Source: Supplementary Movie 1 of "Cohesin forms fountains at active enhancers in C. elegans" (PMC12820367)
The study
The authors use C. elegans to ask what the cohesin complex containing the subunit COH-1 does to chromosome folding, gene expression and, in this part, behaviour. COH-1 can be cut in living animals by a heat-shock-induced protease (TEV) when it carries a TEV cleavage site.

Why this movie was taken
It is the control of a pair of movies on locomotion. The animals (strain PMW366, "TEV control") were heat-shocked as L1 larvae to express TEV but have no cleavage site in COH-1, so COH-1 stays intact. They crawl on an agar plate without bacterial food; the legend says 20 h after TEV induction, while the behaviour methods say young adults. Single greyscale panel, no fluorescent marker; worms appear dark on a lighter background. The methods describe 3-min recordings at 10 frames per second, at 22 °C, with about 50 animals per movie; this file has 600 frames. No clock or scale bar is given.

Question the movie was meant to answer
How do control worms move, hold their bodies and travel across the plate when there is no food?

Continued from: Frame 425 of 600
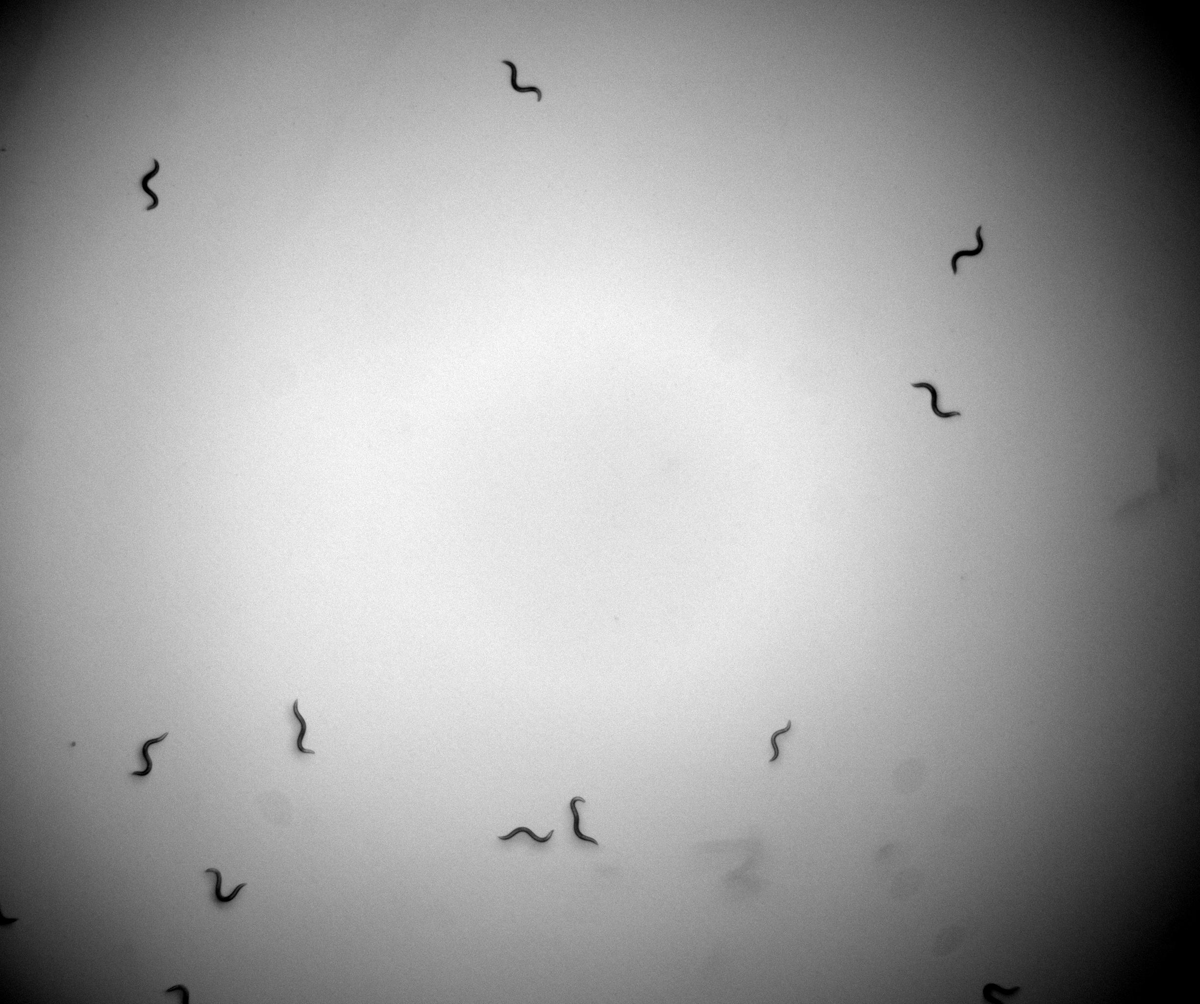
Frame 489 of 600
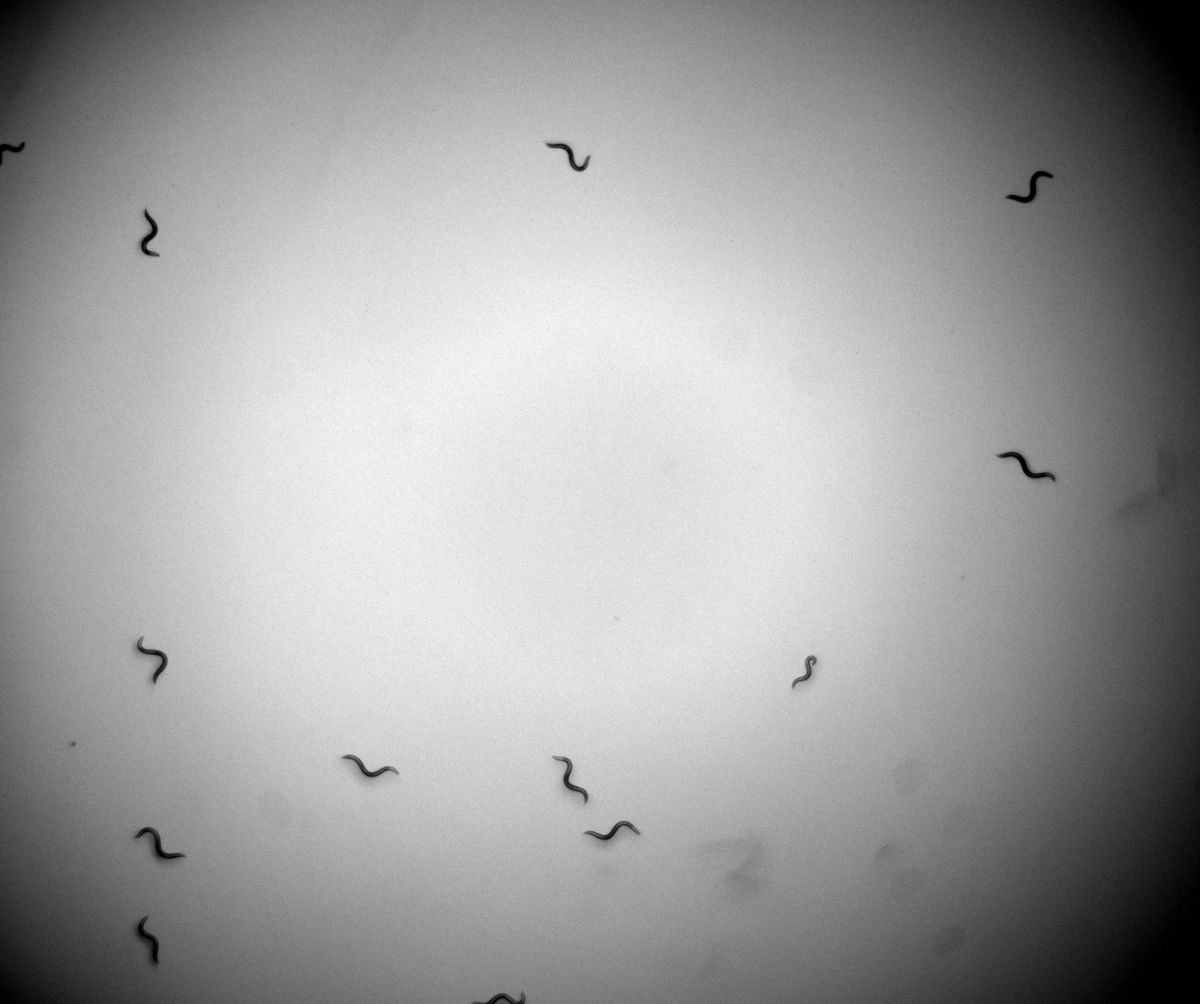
Forward drive survives a second clear contact. The steady runner reaches the slow, bent worm near the lower edge, overlaps its lower end, slows to somewhat under half its former speed, then slides past and keeps its heading without backing up. This slowing resembles that in the upper-right crossing, so contact may slow a worm briefly without triggering reversal. The bent worm continues upward with clearer S-waves, gaining almost a body length. In other work, tail touch promotes forward movement through PLM and PVC neurons, but its recovery had already begun, so touch may not be the cause.

To their left, one worm swings from vertical to rightward through a deep bend without looping, then runs with regular waves. The small, pale worm climbs, slows and ends with its leading end tightly hooked, perhaps beginning another turn.

Most other interior worms advance about one to two body lengths; the upper-left animal is again among the slower. Worms still enter and leave singly, so dispersal continues.

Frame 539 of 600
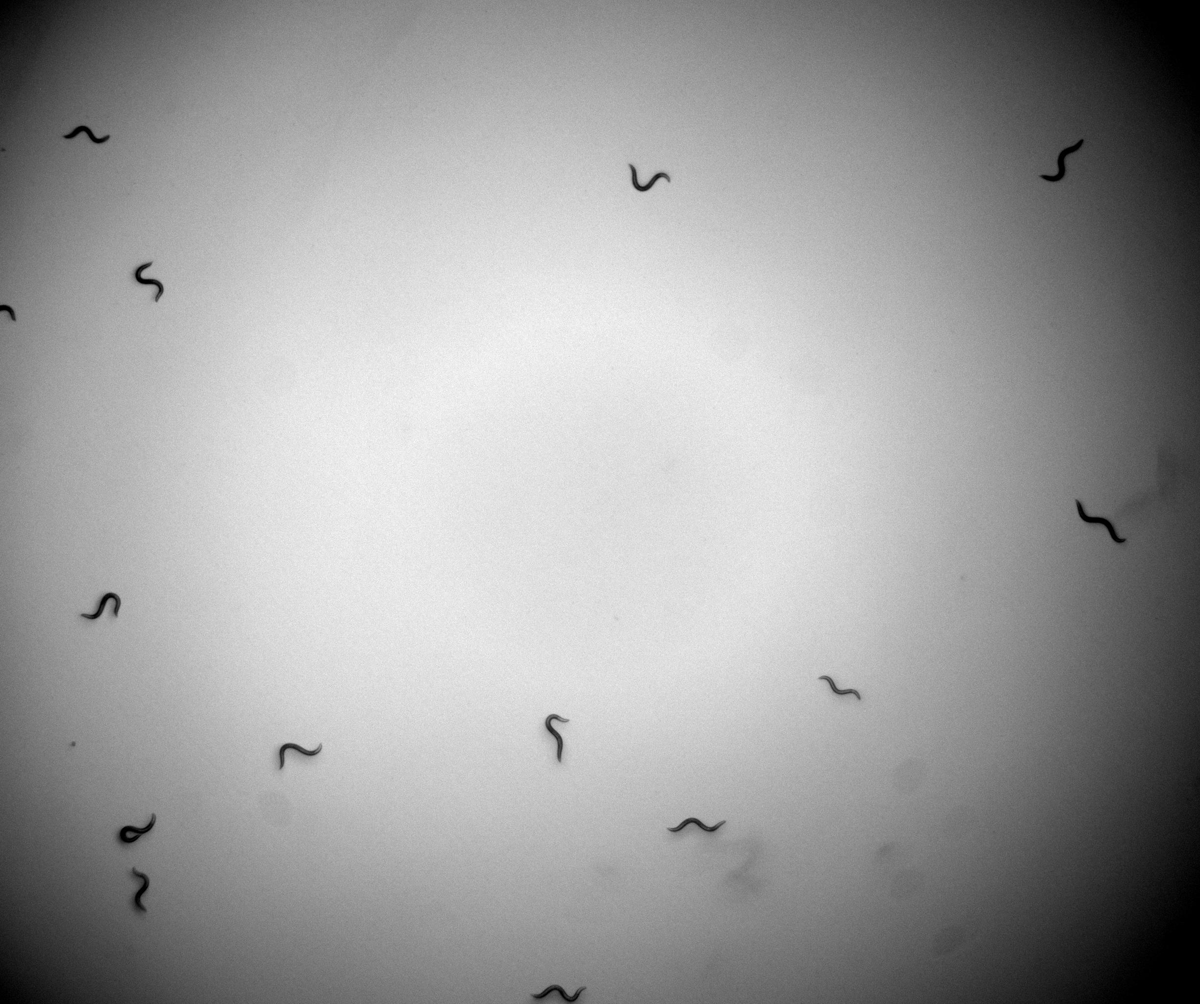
Backward drive takes over in one worm while others reorient from forward runs. The worm that had swung rightward, to the left of the earlier collision, stops soon after the interval begins and then crawls straight backward on regular waves for about one and a half body lengths, its tail leading. No contact or neighbour sets this off, so the reversal looks spontaneous. In other work, command interneurons such as AVA drive such reversals; it is still backing, with no turn yet.

Two others make omega turns at different paces. The small, pale worm's hook closes into a loop, as suspected, then reopens, and the worm leaves toward the lower right on shallow waves, turned from its climb by somewhat more than a right angle. At lower left, another worm curls its leading end back onto its body with no reversal and stays looped for the rest of the interval. Its loop has already outlasted the pale worm's, perhaps because the bending command on one side persists longer. A follower comes within about half a body length, but the loop formed first, and no contact is visible. Farther up the left side, a worm folds through an open hairpin and heads toward the left edge.

Elsewhere, most worms gain one to two body lengths, and the runner past the collision keeps its heading. The formerly bent worm climbs nearly a body length, then hooks its leading end again. Two animals come in at the left edge and none leaves.

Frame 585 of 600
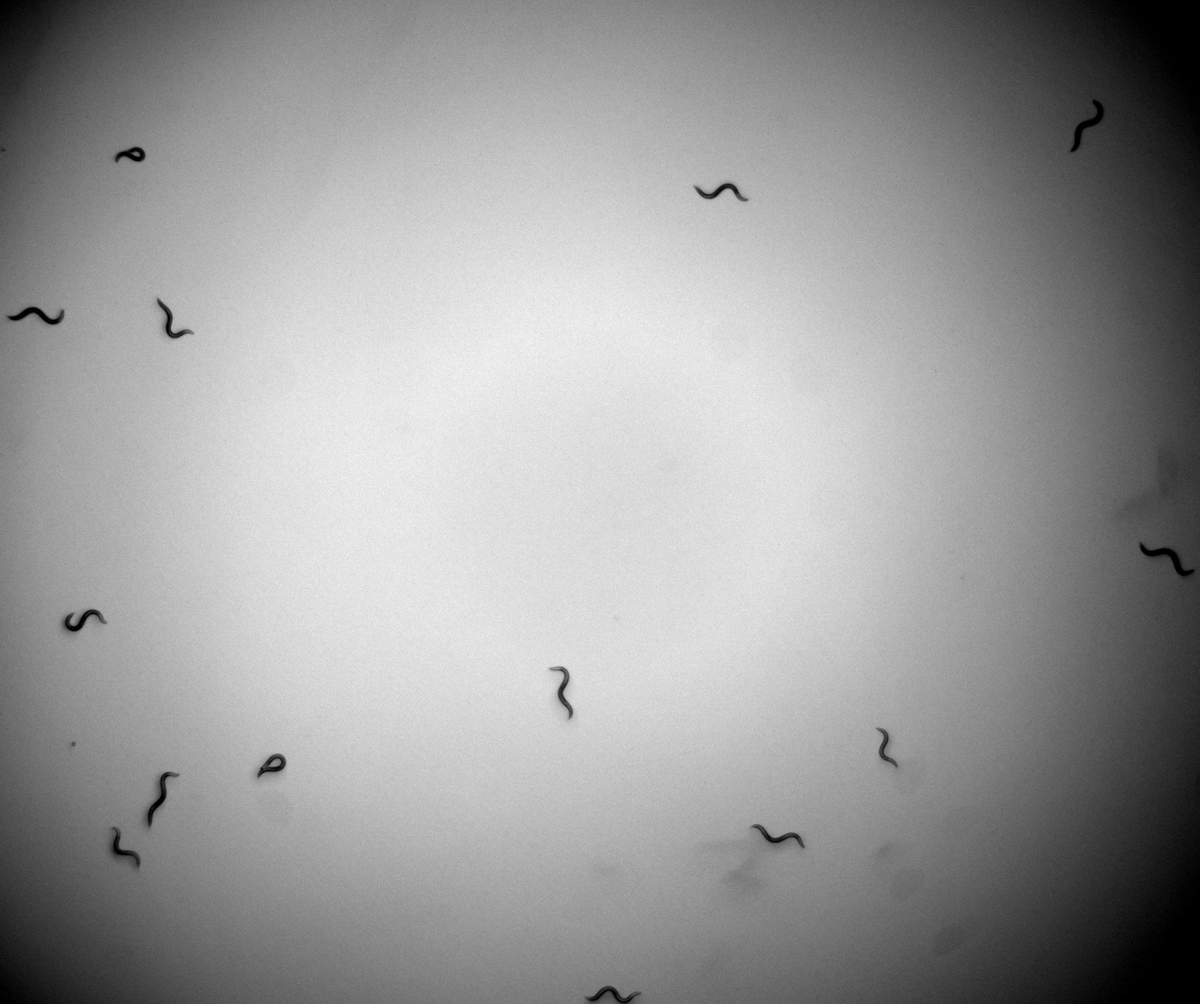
Several worms now switch into omega turns, by more than one route. An upper-left worm that came in from the left edge runs rightward and the left-side worm leftward, and each curls its leading end into a loop with no reversal; the left-side worm's is already reopening. Between them and the steady runner, the backing worm ends its long reversal, about two body lengths in all, and its trailing end then curls into a loop. That end is its head, since it led the last rightward run, so this is a complete reversal-then-omega sequence, as in other work where backward command interneurons precede the deep bend.

The long-lasting lower-left loop opens promptly and the worm leaves upward on regular waves; its follower nearly reaches its tail, then bends away without backing. The repeatedly bent worm's hook did not develop into a turn: its body realigns and it climbs almost one body length. The pale worm steers gently downward, and other runs continue, so intact-COH-1 animals still mix runs and turns independently.

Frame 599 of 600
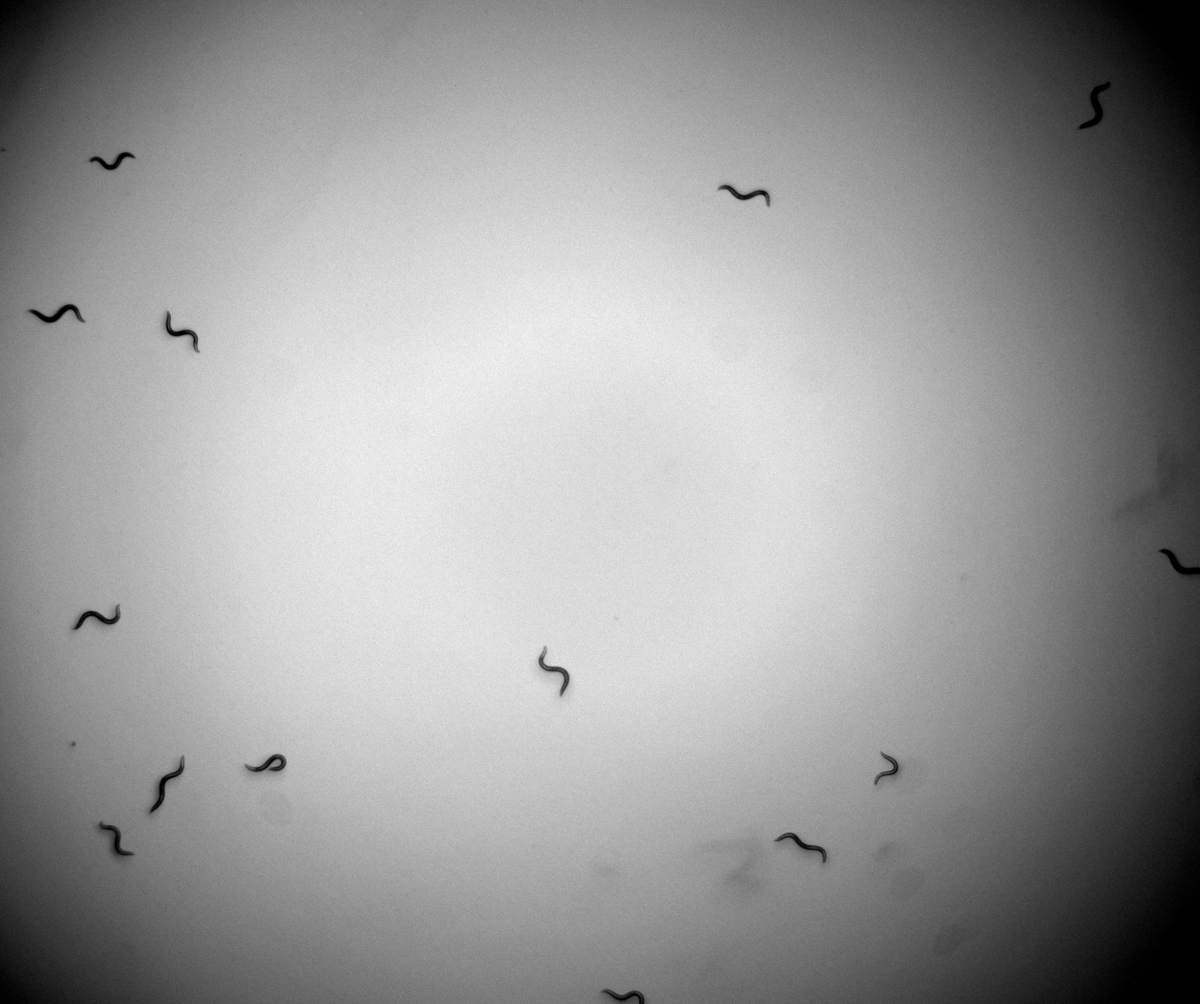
The turning program hands back to forward crawling in the two worms that had looped from forward runs. The upper-left worm slides out of its loop and leaves leftward, and the left-side worm straightens its hook and leaves rightward, so each omega turn roughly reverses its heading and regular S-waves return at once. The worm that looped after its long reversal is slower: its loop is still partly closed, with one end now reaching leftward, probably the head sliding out past the tail. The pale worm's body deepens into a C-shaped bend as it moves down, which could be steering or the start of another turn.

Most other worms gain a fifth to a half body length, in keeping with this short interval; the right-edge animal is leaving.

Over the movie, these controls show robust wave-driven runs, broken by brief omega turns, occasional reversals and graded steering, and they spread without clumping. Whether this depends on COH-1 needs the paired movie with COH-1 cleaved.

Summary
Each worm crawls by passing alternating muscle contractions along its body. From other work, cholinergic and GABAergic motor neurons drive opposite sides in antiphase, stretch feedback carries the bend along, and command and head-bending neurons set direction and turning. Times are frame numbers, because the real time step is unsure.

At frame 1 about thirteen worms held S-shaped postures. By frame 77 these had proved to be travelling waves, and most worms then gained about one to two and a half body lengths per 60–75 frames. Omega turns and tight hairpins interrupted runs in frames 1–153, 153–229, 229–330 and 489–599, and regular waves usually returned at once. Clear reversals were few: two by one upper-left worm (about frames 34–55 and 105–132), one by its neighbour backing in over the upper edge (95–132), and one long reversal of about two body lengths (495–560). Three of these four led into a deep turn. Gradual steering changed many headings, especially in frames 305–425. Worms met or nearly met in frames 229–365 and 425–489 without reversing. Animals entered and left singly throughout, and none clumped. At frame 599 one worm was still partly looped.

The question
Off food, control worms mostly crawl forward in sustained runs, holding S-shaped bodies with about one to one and a half waves. They reorient through steering, omega turns and occasional reversals, and they travel singly in many directions. Frames 1 and 77 show posture and wave travel; frames 229 and 365 show runs and dispersal; frames 539 and 599 show reversal, turns and recovery.

The movie answers this clearly for posture and style of movement, but only partly for travel. Without a scale or a sure clock it gives no absolute speed. Worms leaving the field cut tracks short. It cannot show what COH-1 does without the cleaved partner movie.

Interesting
1. Worms that met kept going forward, at most slowing to around half speed (frames 229–305 and 425–489), even when a nose reached a flank. Off-food roaming may raise the threshold for touch-evoked reversal, or the contacts may have been too light. I am fairly sure of the behaviour and unsure of the cause, as there were few encounters. Score head and flank contacts on and off food, and in touch-receptor mutants.

2. Of nine closed or nearly closed loops, only two followed a reversal (the worm backing in near frame 95 and the long reversal ending near frame 560); the others arose from forward crawling, although escape responses run pause, reversal, omega turn (PMC5030097). Forward runs may recruit the deep-bend circuit directly. Confidence in the count is moderate, because very small backward steps would be missed. Image command and SMD/RIV neurons with calcium reporters during both kinds of turn.

3. The small, pale worm, about a quarter shorter than the others, looped twice and also steered gradually (frames 153–539), so one animal uses both modes. It covered about three of its own lengths per 76 frames early on, so it was not slow. Its size and paleness could mean it is younger or thinner, and its frequent turning could reflect stage or individual state. I am fairly sure of the turns, unsure of the link. Track staged animals of measured size for longer.

